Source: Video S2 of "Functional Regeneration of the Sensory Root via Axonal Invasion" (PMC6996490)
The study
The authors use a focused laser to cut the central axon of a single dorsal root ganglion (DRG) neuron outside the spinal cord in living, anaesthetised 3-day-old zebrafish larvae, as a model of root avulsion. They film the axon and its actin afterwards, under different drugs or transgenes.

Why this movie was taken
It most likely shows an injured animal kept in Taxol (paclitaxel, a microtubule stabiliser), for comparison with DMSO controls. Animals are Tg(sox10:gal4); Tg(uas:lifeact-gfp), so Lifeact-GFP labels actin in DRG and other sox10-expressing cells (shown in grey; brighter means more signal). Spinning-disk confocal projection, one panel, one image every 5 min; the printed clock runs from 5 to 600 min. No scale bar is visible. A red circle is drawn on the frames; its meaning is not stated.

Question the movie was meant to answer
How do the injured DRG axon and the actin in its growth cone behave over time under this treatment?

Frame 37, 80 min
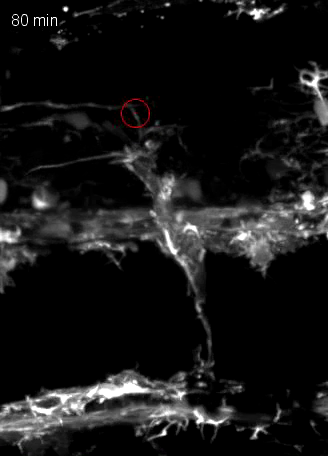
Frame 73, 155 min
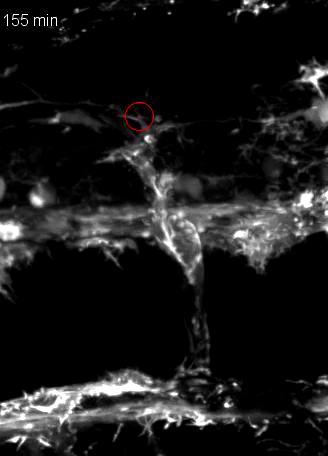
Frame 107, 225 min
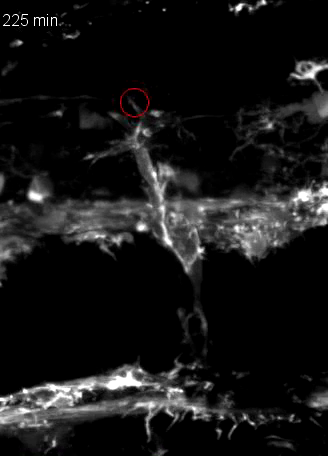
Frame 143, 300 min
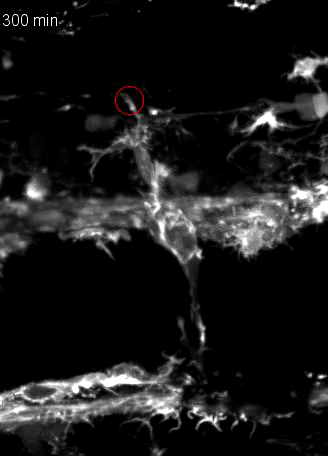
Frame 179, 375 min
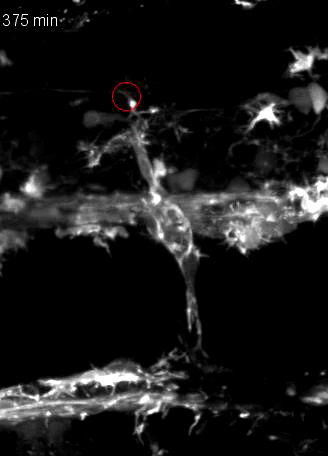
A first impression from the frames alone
A labelled cell body moves toward the probable entry zone and rounds up shortly before the circled focus forms. Seen: at the start this body is elongated, lies well away from the ganglion's stalk and is tapered along the cord. Through about 140 min it barely moves. Between about 155 and 240 min it comes much closer to the stalk and becomes shorter and rounder, while the longitudinal fibre beside it fades. It then stays there to 600 min. The move runs against the slow later drift of neighbouring landmarks, so it is not simple tissue shift. Compact Lifeact builds in the circled process from about 270 min, and the later fibre passes just dorsal to this body. Inference: a sox10-lineage cell, perhaps glial, may be recruited to the site and may guide, block or loosen the boundary; ordinary migration is equally possible. The notes do not describe this cell.

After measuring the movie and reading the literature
A neighbouring cell jumps toward the injured nerve entry
In one filmed fish, one faintly labelled cell let go at its far end and slid toward the nerve entry within about 25 minutes, roughly an hour or more before the regrowing axon built its bright actin spot; it looks like ordinary migration, and nothing shows that it responded to the injury or affected the axon.

The claims of recruitment and of an effect on the axon cannot be tested with this material. There is one labelled channel, one cell in one animal, no uninjured segment and no ablation. What can be tested is the movement.

That movement is real. After removing repeated frames, one dim body can be followed without a gap. Between 125-175 and 195-245 min it shifts 17 px toward the stalk; each of four landmarks used alone gives 16.4-17.9 px, so drift is not the cause. Its largest 40-min step, 16.1 px, starts at 180 min and exceeds the largest steps of four other bodies in the movie, 8.1-12.0 px. The fast phase lasts about 25 min, briefer than the reader reported. The cell is also the most mobile of the five at other times, so the jump is less exceptional than it looks.

A bright bulb marks the cell's far end. At 185-195 min the body pulls away from it; the bulb stays, then moves after the body and fades. This is how a migrating cell looks when it releases its rear, though a soma recoiling after losing a neurite is a fair rival. By eye a process points at the stalk early and a neck lies there late, but measured signal along that path is close to background at 125-180 min. I therefore do not claim that the cell was attached when it jumped. Shortening accompanies the jump, but lasting roundness is clear only late.

The neighbouring fibre is already dim near the entry before the jump. The axon's compact focus is clear at 265-285 min, 60-90 min later. This order occurs once; none of three other movies shows the jump, and none is a matched control.

The source paper does not describe this cell in the text, Figures 1-3 or Figures S1-S2. The behaviour has relatives: sox10+ oligodendrocyte progenitors migrate to the entry zone in development, earlier with Taxol or a breach, and glia near the ganglion move similarly after real and mock axotomy. What is left as new is the order of events after injury, seen once.

I judge the observation confirmed, narrowed in time, and the proposed role undecided. A lineage marker, 3D tracking beside uninjured segments, and ablation before the focus forms would settle it.

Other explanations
1. A spinal neuron or other bipolar labelled cell whose far neurite detached, with soma recoil (about 0.27). For: abrupt shift, shortening, bulb left in place. Against: the bulb advances toward the body afterwards and the soma persists to 600 min.
2. Passive pull by the stalk or the fading fibre (about 0.1). For: a process is aimed at the stalk and the fibre fades over the same hours. Against: no continuous link measurable at 125-180 min; fibre dimming near the entry begins earlier; landmarks do not jump.
3. Drift, focus change or substitution (under 0.05). Against: continuous body, consistent jump with each landmark. For: projected signal falls.
4. Ordinary developmental migration independent of injury: compatible with the best explanation and not separable here. The cell's generally high mobility, and similar glial movement after mock injury in PMC12885379, favour it.

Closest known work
PMC9207214 (opened), nearest: same laboratory, including sox10:gal4; uas:lifeact-gfp. Same: sox10+ oligodendrocyte progenitors migrate to the DREZ, 80% of the directed cluster contact it; Taxol or an artificial breach brings initiation forward; breach brings more non-sensory cells within 50 um. Differs: development at 48-72 hpf, migration after axon entry, no axotomy of a formed root. Left as new: only the order (one cell moves before the invasive focus after root injury) and the rear release, n = 1.
PMC12885379 (opened): central DRG axotomy at 3 dpf; sox10+ glial nuclei near the ganglion move dorsally 8.1 um after injury and 7.2 um after mock injury; glial ablation raises regrowth from 11% to 33%. Differs: glia around the DRG, not a body beside the tract. It argues against assuming injury recruitment.
PMC6402705 (opened at passages): same avulsion model; microglia leave the cord, oligodendrocyte emigration not detected. Different cell type and direction.
PMC3062553 (not opened; abstract opening only): neuronal soma translocation needs release of adhesions.

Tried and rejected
Global drift as the cause: rejected, leave-one-landmark test +16.4 to +17.9 px. My own earlier claim that the cell was tethered to the stalk throughout: withdrawn, bottleneck test near background at 125-180 min. First segmentation merged soma with stalk processes after about 400 min; late values discarded. Fibre fading as the trigger: not supported. Match to Figure 2B: not established. Same event elsewhere: 0 of 3 movies.

